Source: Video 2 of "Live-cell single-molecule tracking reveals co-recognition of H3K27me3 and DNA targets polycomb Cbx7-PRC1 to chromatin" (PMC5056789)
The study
The authors track single molecules in living mouse embryonic stem (mES) cells to measure how Polycomb Cbx proteins move in the nucleus and bind chromatin, and use mutants to ask what targets them there.

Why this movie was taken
It is one of two validation recordings for the tracking system; the other films the histone fusion H2A-HaloTag. Here wild-type (PGK12.1) mES cells stably express HaloTag fused only to a nuclear localization sequence (NLS), with no Cbx or histone part. HaloTag is labelled sparsely with the dye Janelia Fluor 549, shown in green, so individual fluorescent spots are meant to be single labelled molecules. Imaging uses inclined thin-sheet (HILO) illumination, which lowers background, with a 100x objective and an EMCCD camera. Single panel, one channel, a 2D projection of 3D motion. Exposure is 30 ms with no dark interval; 200 frames, printed clock 0 to 5970 ms. Scale bar 2 µm. No nuclear outline or DNA marker is shown.

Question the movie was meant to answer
How do individual HaloTag-NLS molecules behave over time, and how mobile or stationary are they?

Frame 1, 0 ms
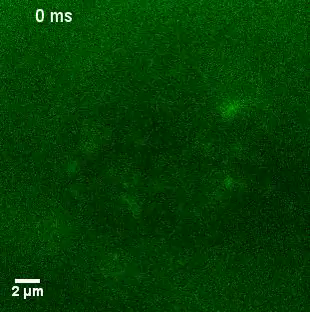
HaloTag-NLS is a near-minimal nuclear protein: a roughly 33 kDa tag that carries the JF549 dye, plus a signal that importins recognise and carry through nuclear pores, with RanGTP releasing the cargo inside. It has no Cbx or histone part, so nothing in its design should hold it on chromatin. In a living ES nucleus it should mostly diffuse between chromatin fibres, with brief nonspecific contacts and perhaps importin binding slowing it. The recording therefore probes what an unanchored molecule looks like to the tracking system, the counterpart to chromatin-incorporated H2A.

At the start, only a handful of labelled molecules stand out above a diffuse haze, as expected from sparse labelling. Their signals differ: one is a compact spot, one a broader, brighter patch 1-2 µm across, and another a faint elongated smear. At a diffusion coefficient of several µm²/s, a molecule would wander about a micrometre during one 30 ms exposure, so the smear is probably a moving molecule. The compact spot may be slower or momentarily held. The broad patch could instead be out of focus, or several molecules together. One exposure cannot measure mobility, and without a nuclear marker I cannot confirm that every signal is intranuclear.

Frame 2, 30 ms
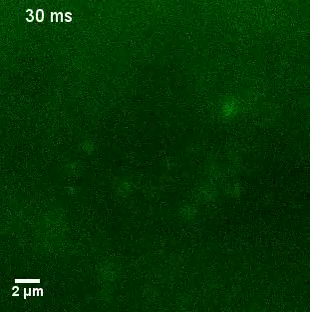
Most HaloTag-NLS molecules appear to move or leave view between consecutive exposures, as expected for a protein with no chromatin anchor. The compact spot is gone from its place, and a fainter signal lies about 0.9 µm away; new faint, blurred signals appear elsewhere. If the first pair is one molecule, that step corresponds to roughly 7 µm²/s, plausible for a small nuclear protein, but the identity is a guess. Molecules also leave and enter the thin focal layer, blink or bleach. Any hold on the compact spot was therefore probably brief. The elongated smear is less clear-cut: most of it is gone, but a compact signal remains at one end within about 0.1 µm, so part of it may have come from a slow or briefly paused molecule.

The bright patch behaves differently, staying within about 0.2 µm and remaining broad. A freely diffusing molecule would rarely do this, so it is more likely a slow or trapped cluster, or an out-of-focus immobile source. A dimmer site on the opposite side also persists weakly. The surrounding haze falls by almost a fifth in this one exposure, perhaps through early bleaching or entry of the dye into dark states.

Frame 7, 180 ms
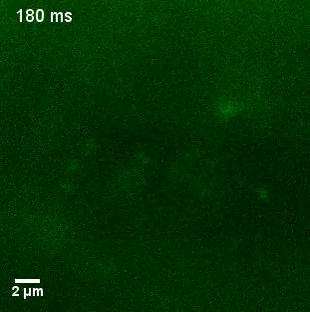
Two populations are separating: HaloTag-NLS molecules that pass through the focal layer in about one exposure, and a few sources that barely move. Around the centre, faint patches and smears up to a few micrometres long change from exposure to exposure, as expected for unanchored protein wandering between chromatin fibres. A sharp spot stands out only at 150 ms. The one now visible lies about 7 µm away, too far for plausible diffusion in 30 ms, so it is probably another molecule entering focus or slowing briefly.

The broad bright patch holds its place for the whole 150 ms, while a molecule diffusing at 7 µm²/s would typically travel about 2 µm. On the opposite side, a dim spot also stays within about 0.2 µm, and a neighbour recurs more erratically. These could be nonspecifically held molecules, aggregates, or fluorescence unrelated to nuclear HaloTag; the patch's breadth and persistence favour a cluster or out-of-focus source. Immobility alone does not show chromatin binding.

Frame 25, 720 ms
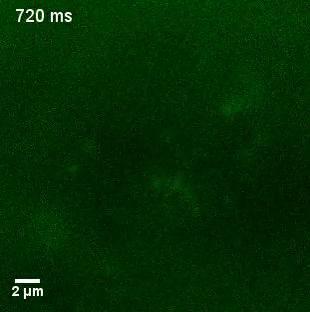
HaloTag-NLS molecules keep exchanging through the focal layer: in the central region, no spot holds its place over this half-second, while new blurs and smears keep appearing elsewhere. This fits unanchored protein diffusing in and out of the layer, and the newcomers show that fluorescent molecules remain despite bleaching. The arc now near the centre spans about 4 µm. One molecule covering that in 30 ms would need over 100 µm²/s, faster than even a small protein in water, so it is more likely several overlapping paths; the longest earlier smears may be too.

The persistent sources lie around this region, perhaps outside the nucleus, though no marker confirms that. Two dim spots on one side recur within about 0.4 µm, while a third neighbour fades, through bleaching, blinking or defocus. The bright patch dims and stretches, briefly becoming diffuse, so it is probably a changing group of sources and not one rigidly held molecule.

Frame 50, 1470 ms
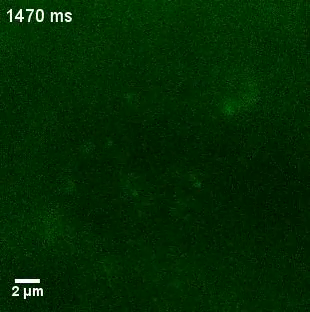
HaloTag-NLS molecules keep turning over in the central region: the arc is gone by the next exposure, a smear about 2 µm long appears at 1080 ms, and it too has gone by 1230 ms. That length is plausible for one fast molecule in a single exposure, although a second signal beside it leaves overlap possible. Several sharper spots now stand out, probably molecules that happen to be in focus or moving less during this exposure.

At the flank opposite the bright patch, one older dim spot persists while another falls to roughly half its earlier level near 930 ms and remains as a faint source, perhaps after part of its dye bleached. Two newer signals appear beside them. One is present in every exposure from 1320 to 1470 ms within about 0.15 µm; the other flickers from 1350 ms. Free diffusion at 7 µm²/s would typically carry a molecule about 2 µm over 150 ms, so the first is probably one held molecule and not a series of replacements.

The bright patch now resolves into a compact, nearly fixed end and a fainter arc, supporting a composite source. Its persistence does not show chromatin binding.

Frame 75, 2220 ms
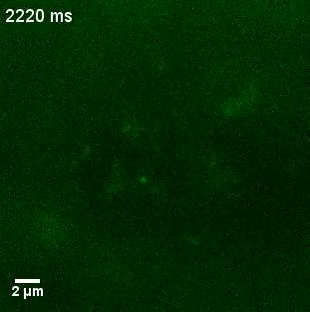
A HaloTag-NLS signal now appears to be caught in the act of stopping, while most of the population keeps diffusing. From 1800 to 1950 ms a faint central signal wanders about 1 to 0.7 µm from one place; by 1980 ms a spot twice as bright lies within about 0.3 µm of it, and from 2040 to 2220 ms it is fixed there within about 0.1 µm. The sequence is most simply one molecule moving into focus and becoming held, although a second molecule could have taken over at the brightening. This makes something already fixed before recording less likely, so lacking a chromatin-binding part does not guarantee movement.

At the flank, the spot held since 1320 ms stays through 1890 ms within about 0.15 µm, then vanishes in one exposure, as one dye bleaching or one molecule leaving would look. Its neighbour lasts only until about 1590 ms. A brighter spot nearby stays within about 0.2 µm from 1800 to 1890 ms, shifts slightly, and has left by 1950 ms.

Such pauses could be nonspecific contacts with chromatin or other nuclear structures, but they could also be proteins caught in aggregates or dye sticking to a structure. Elsewhere, spots and broad blurs come and go within an exposure, consistent with mobile protein. The composite patch persists, its compact end more diffuse at the last view.

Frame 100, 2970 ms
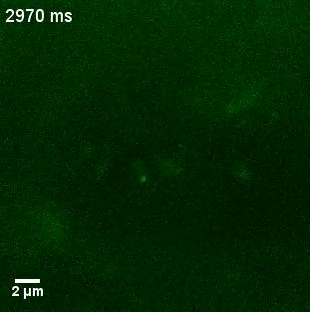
A second HaloTag-NLS signal now becomes held about 3 µm from the first, while the molecules around them keep diffusing. It appears in a single exposure at 2730 ms, is sharpest then, and is present in every exposure through 2970 ms in the same place. A broad smear beside it at 2970 ms is probably another molecule passing. Spots near the same place at 2520 to 2580 ms lay about 0.6-1 µm away and did not stay.

The central spot stays within about 0.1 µm in every exposure from 2220 to 2970 ms, extending its hold to about 1 s with no clear dimming; free diffusion at 7 µm²/s would typically carry a molecule more than 4 µm over this interval. A trapped or misfolded HaloTag, an aggregate that became caught, or dye stuck to a structure could all do this; an unusually long chromatin contact is also possible. Its compactness fits one molecule, but single-step bleaching would be needed to show that. A tracker would score both spots as bound even though the protein has no chromatin-binding part.

Elsewhere, faint signals keep turning over, and the composite patch persists with fluctuating shape.

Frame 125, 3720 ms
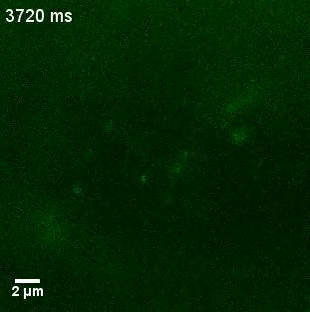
Two HaloTag-NLS signals remain held side by side, while most molecules still wander through the focal layer. The central spot appears in every exposure within about 0.1 µm, extending its hold to about 1.7 s, when 7 µm²/s diffusion would typically carry a molecule about 7 µm. Its brightness slips modestly near 3 s and then fluctuates without a clear single-step loss, so a caught aggregate, stuck dye and one trapped molecule all remain possible.

Nearly 3 µm away, the second signal is also present in every exposure, mostly within about 0.1 µm, at a fairly steady level and now for about 1 s. A steady level after an abrupt start fits one held molecule better than repeated replacement. The smear there at 3720 ms is probably another molecule passing, since the sharp spot is alone again at the following exposure.

A third signal lies about 0.9 µm apart at 3480 and 3600 ms, and a sharp spot then appears another 1.3 µm along at 3630 ms, nearer the central spot, before losing its identity among other signals. If one molecule, it moved less than 7 µm²/s would predict, perhaps through transient contacts. Elsewhere, a new blur near the composite patch and a fainter spot on the opposite flank show continued exchange.

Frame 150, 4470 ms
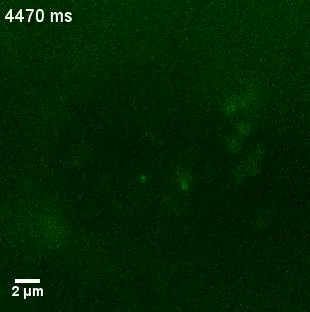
One held HaloTag-NLS signal appears to be released, while the other stays. The second site keeps its place in every exposure to 4350 ms, a hold of about 1.6 s, and empties in a single exposure at 4380 ms. In that same exposure a spot of similar brightness appears about 0.8 µm away, and a spot can be followed onward in steps of 0.4-0.5 µm to 4470 ms, with the old place left mostly empty apart from passing smears. Bleaching would not produce this moving spot, so a molecule letting go and diffusing is the simplest reading, though another molecule passing as the first bleached cannot be excluded. An abrupt start, steady level and abrupt end fit a single molecule. It also makes dye permanently stuck to the glass a poor explanation for this site.

The central spot appears in every exposure within about 0.1 µm, extending its hold to about 2.5 s, when free diffusion at 7 µm²/s would typically carry a molecule more than 8 µm. It still shows no clear loss step.

Mobile exchange continues: the blur beside the composite patch is gone by 3750 ms, and at 4470 ms several blurs line that flank over about 5 µm, too far for one molecule in 30 ms, so several are probably present. Newcomers show that bleaching has not exhausted the fluorescent pool.

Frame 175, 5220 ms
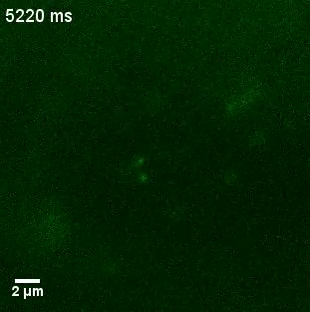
A slowly diffusing HaloTag-NLS signal, probably the one released from the second site, now wanders near the spot that stays held. It can be followed in nearly every exposure from 4500 to 5130 ms, mostly in steps of 0.1-0.7 µm with occasional jumps of about 1 µm. If it is one particle, its diffusion is about 2 µm²/s, well below the 7 µm²/s guessed for a free molecule; unresolved brief contacts or a larger complex could explain this. It pauses for an exposure or two, as at 4680-4710 ms. It is lost at 5160-5190 ms, and a compact spot stands about 1.4 µm from the central one at 5220 ms. Its approach is irregular, so it need not mean directed transport. It brightens well above its held level after about 4680 ms, so a change of focus, or takeover by another molecule, is possible.

The central spot stays within about 0.1 µm in every exposure, extending its hold to about 3.2 s without a clear loss step, even as mobile molecules pass close by.

Other molecules still exchange quickly: the row of blurs along the flank is gone by 4500 ms, and a short streak at 4980 ms is gone by the next exposure. The composite patch persists as a diffuse band.

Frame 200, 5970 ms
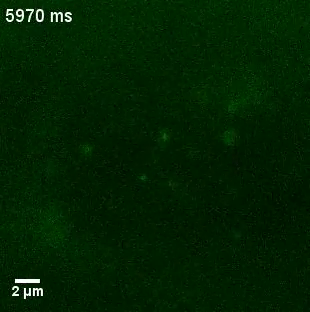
By the end, HaloTag-NLS still behaves as a mostly mobile protein with a small, unusually held minority. The central spot stays within about 0.1 µm in every exposure, extending its hold to about 4 s, when free diffusion at 7 µm²/s would typically carry a molecule more than 10 µm. It looks weaker at 5970 ms, but that is at the low edge of its earlier fluctuations and no loss step is seen, so a caught aggregate, stuck dye and one trapped molecule remain unresolved.

The spot beside it pauses too, staying within about 0.1 µm from 5220 to 5310 ms. It lies about 0.3 µm farther off at 5340 and 5370 ms and is not resolved from 5400 ms, which gives no support for directed transport or capture there.

Unanchored molecules still arrive: at 5730 ms several blurs spread across about 11 µm, and most have dispersed by 5850 ms. On the flank, a bright spot arrives by 5820 ms and stays within about 0.1 µm in every exposure through 5970 ms, a pause of at least 150 ms. The pool is therefore not exhausted by bleaching, and immobility alone remains insufficient evidence for chromatin binding.

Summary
HaloTag-NLS is imported into the nucleus by its localization signal and, with no chromatin-binding part, should then diffuse between chromatin fibres with only brief contacts. Most signals fit this: blurs appear and vanish between 30 ms exposures through 5970 ms, as molecules cross the thin focal layer or bleach. Detections crowd into an oval about 17 by 9 µm, more than twenty times denser than around it, probably the nucleus. The surrounding haze dims, most sharply in the first 30 ms, yet newcomers show that fluorescent molecules remain.

A minority stops. One flank spot is held from 1320 to 1890 ms and vanishes in one exposure. A central signal approaches, brightens by 1980 ms and then stays within about 0.1 µm to the end, about 4 s. A second site, about 3 µm away, fills abruptly at 2730 ms, holds a fairly steady level for 1.6 s, and empties at 4380 ms just as a moving spot appears 0.8 µm away. That spot then wanders at about 2 µm²/s, so this looks like hold and release of one molecule, though replacement is possible. The broad patch outside the oval is a composite source.

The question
Largely answered in kind, not in number. Most HaloTag-NLS is highly mobile. At one detection cut, about 90% of spots in the H2A recording have a spot within 0.2 µm in the next exposure; here it is about half, and about a fifth without the two held sites. Fast molecules blur and are missed, so even this overstates stopping. Related work in mES cells with the same dye and exposure found about 8% of HaloTag-NLS bound, against 82% of H2A, and a negligible long-lived fraction [PMC5970213]; continuous exposure alone can roughly double the apparent bound fraction of a free Halo-NLS [PMC5809147].

The movie does not give a population diffusion coefficient or bound fraction. The 7 µm²/s came from one uncertain pairing, and no nuclear marker confirms location.

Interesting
1. One signal holds for about 4 s after apparently arriving by diffusion. It could be trapped HaloTag, a caught aggregate, dye stuck to a structure, or a rare long contact. I am confident that it persists, fairly confident that it arrived, and unsure of the cause. Dye-only cells, a DNA marker and longer recording to its bleaching step would help.

2. The second site's molecule seems to let go and then move slowly, not at the speed of free protein. It may be a complex, or be making contacts too brief to resolve. Confidence is moderate, because its brightness rises later and identity could switch. Shorter, stroboscopic exposures and sparser labelling would test it.

3. The composite patch and a broad haze on the opposite side lie outside the oval and persist, and dim flank spots near its rim fade slowly instead of in single steps. They could be cytoplasmic dye, autofluorescence or protein beside the nucleus; the rim spots might instead be protein near the envelope. Persistence is fairly certain, location a guess. Unlabelled cells, dye-only cells, and DNA, nuclear-envelope and organelle markers would distinguish these.

